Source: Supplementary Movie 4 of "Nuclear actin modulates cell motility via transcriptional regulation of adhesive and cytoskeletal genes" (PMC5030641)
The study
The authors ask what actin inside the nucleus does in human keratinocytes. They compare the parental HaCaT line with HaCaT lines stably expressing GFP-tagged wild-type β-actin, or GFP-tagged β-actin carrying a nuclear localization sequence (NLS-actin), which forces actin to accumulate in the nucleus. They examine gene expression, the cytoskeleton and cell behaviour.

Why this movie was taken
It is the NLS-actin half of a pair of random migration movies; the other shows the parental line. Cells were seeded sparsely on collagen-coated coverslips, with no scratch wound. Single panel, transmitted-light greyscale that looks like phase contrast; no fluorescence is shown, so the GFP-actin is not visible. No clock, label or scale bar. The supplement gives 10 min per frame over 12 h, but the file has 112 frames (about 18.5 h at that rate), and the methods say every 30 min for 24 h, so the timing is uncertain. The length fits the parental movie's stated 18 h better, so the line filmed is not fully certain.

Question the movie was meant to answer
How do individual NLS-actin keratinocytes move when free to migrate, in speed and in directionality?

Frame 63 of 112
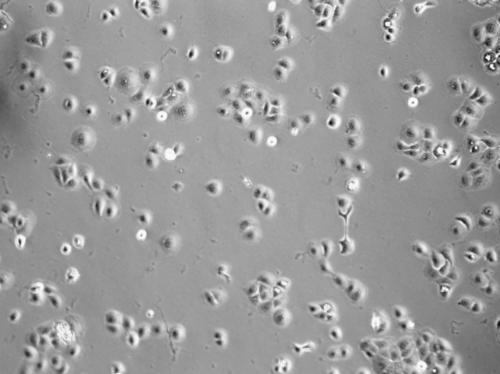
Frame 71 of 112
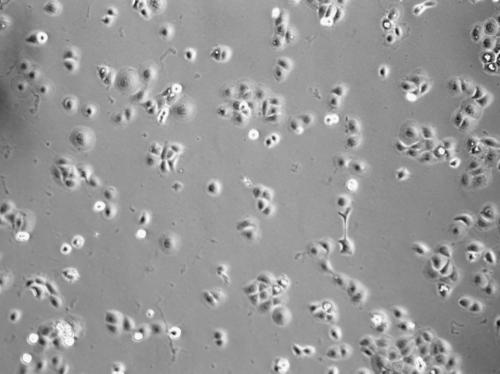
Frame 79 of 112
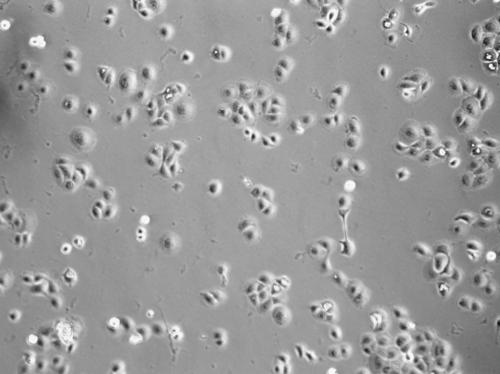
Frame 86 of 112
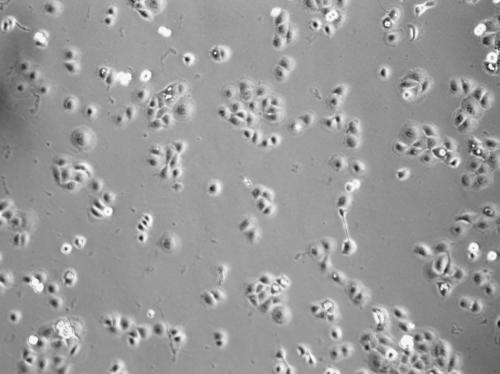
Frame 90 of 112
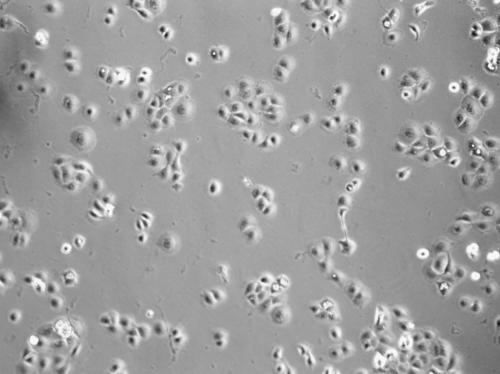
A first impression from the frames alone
Both cells of one pair take about twice the usual time in mitosis, one after the other. The lower cell is round by frame 63 and does not become lobed until about 75. Its partner rounds at about 72 and cleaves at about 83. Each therefore stays round for roughly 11-12 frames, against about 4-6 in several other divisions followed here. The notes treat the first as possible damage and the second as slow but not arrested. Taken together, two slow mitoses in one pair suggest a shared cause: inherited mitotic stress, ploidy or centrosome state if they are sisters, or a local effect such as weak spreading. Both finish and their daughters flatten, so this is delay, not arrest. Their sisterhood is a guess, because they were already paired at frame 1.

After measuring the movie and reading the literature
One pair of skin cells divided slowly
Two neighbouring keratinocytes, one after the other, each took about twice the usual time to divide and both finished normally, but similarly slow single divisions occur elsewhere in this movie and in the untreated-line movie, so one slow pair does not show a shared cause.

What could not be tested comes first: these two cells were already together at frame 1, so nobody saw them born as sisters, and the movie shows no chromosomes or centrosomes. The cause of the slow divisions is untested.

A keratinocyte about to divide rounds up, appears bright, pinches in two and spreads again. The finding is that both cells of one pair stayed round about twice as long as usual, in turn.

That timing is seen. The lower cell rounds at frame 63 and pinches at 75; its partner rounds at 72 and pinches at 82: 12 and 10 frames. Each makes two daughters that spread, so this is delay, not arrest or death.

To learn what is usual I detected rounded cells and read rounding and cleavage from strips. In the NLS-actin movie 60 scorable divisions had a median of 5.5 frames. Six took 10 or more: this pair and four others. In the parental movie 4 of 32 did, the longest 21, and two more stayed round for at least 20. The two movies do not differ detectably (p=0.54). Slow division is found in both, so neither this pair nor nuclear actin is needed to explain it.

Does the pairing point to a shared cause? Only 1 of 11 close neighbour pairs in this movie was doubly slow; shuffled durations produce one 9% of the time, and this pair was noticed because it was slow. Other close pairs disagree: 17 versus 5, 14 versus 6. Sparse surroundings and elapsed time do not predict duration.

One result goes against my reading. Choosing pairs by position and time alone, the 7 closest pairs (within 16 px, both movies) match well: they differ by 0.71 frames against 2.68 expected (p=0.008). But at 18 px or more the match is gone (p 0.33-0.68), several cutoffs were tried, and in two parental pairs the cells merge as they divide, so their times are not separately read. Sisters may share mitotic length; these data do not show it.

The paper does not report mitotic timing. Figure 4 shows migration, Figure S1 growth; the text passages and supplement add nothing. The nearest paper opened finds mitosis short and nearly constant. Prolonged mitosis can be remembered by daughters, and tetraploidy alone did not lengthen mitosis in another line. What remains new is small: a slow tail counted in two HaCaT movies, and one slow pair.

Verdict: the slow timing is real; the shared-cause reading is neither shown nor excluded.

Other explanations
1. Shared inherited state (ploidy, centrosomes, earlier mitotic stress). For: two slow divisions in one doublet; the 7 closest pairs agree (p=0.008). Against: sisterhood unseen; lost at 18 px; both divisions look bipolar with two daughters each, no sign of centrosome excess. About 22%.
2. Local effect such as weak spreading or sparse surroundings. For: both cells sit in the sparsest 13-17% of the census. Against: occupancy does not predict duration (rho 0.11, p=0.39); the 15 sparsest cells have median 5. Spreading itself was not measured. About 5%.
3. Phototoxicity or worsening culture. For: 6 of 44 S4 divisions starting after frame 50 took >=9 frames, vs 1 of 16 before. Against: no trend with time in S4 (rho -0.02) or S3 (rho 0.09). About 5%.
4. NLS-actin effect. Against: the parental movie has the same tail and NLS-actin growth is not marked as different in Fig. S1c. One movie per line. Under 3%.
5. Damage or death: excluded by clean cleavage and flattening.
6. Neighbour contact: the upper cell rounds while its partner is still round. Untestable with one case.

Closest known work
Nearest opened: PMC5077699 (Araujo 2016, passages read). Mitosis is short and nearly constant, on average 45 min across seven human and mouse cell lines, CV 0.18 for the distribution quoted. Same: our typical value (about 55 min if 10 min/frame). Differs: longer tail here; no sister comparison in the passages read. What is left as new is only a slow-tail count for HaCaT and one slow pair.
PMC12550545 (review, passages read): prolonged mitosis leaves a memory inherited by daughters. Differs: concerns daughter arrest, not two slow sisters.
PMC6039982 (passages read): A549 sisters under toxin tend to share death mode and morphology. Differs: not mitotic duration.
PMC10257419 (passages read): untreated tetraploid HAP1 cells are not slower than diploids (30 vs 34 min), so ploidy alone is a weak explanation.
PMC5029634 (passages read): time-lapse of HaCaT fates under cisplatin; no sister timing in those passages.
PMC10620154 (abstract only): strong light prolongs mitosis.
No search returned a paper on matched mitotic duration in HaCaT sisters.

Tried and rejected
Looser detectors (smoothed brightness; fraction of bright pixels) caught interphase haloes and were replaced by mean disc brightness plus manual strips. Time trend, local occupancy and line difference found nothing. Neighbour concordance by simple distance: S4 p 0.57-0.91; S3 p 0.01-0.05 on 2-4 pairs. Hand-picked doublets: p=0.03 and 0.005, replaced by the duration-blind rule: p 0.003-0.008 at 16 px (3-8 pairs), 0.33-0.68 at 18-25 px. Doubly slow pairs under that rule: 7-12% of shuffles at round-up gaps of 10-15 frames. At a 5-frame gap the focal pair drops out and no slow pair is left. Possible second divisions: 10 S4 and 7 S3 roundings lie within 20 px of an earlier cleavage; lineage was not traced. Scratch movies gave 315 (S1) and 148 (S2) detector tracks, crowded with long-lasting bright objects, and were not scored. The literature search matches titles and abstracts only and may have missed work on sister mitotic timing.

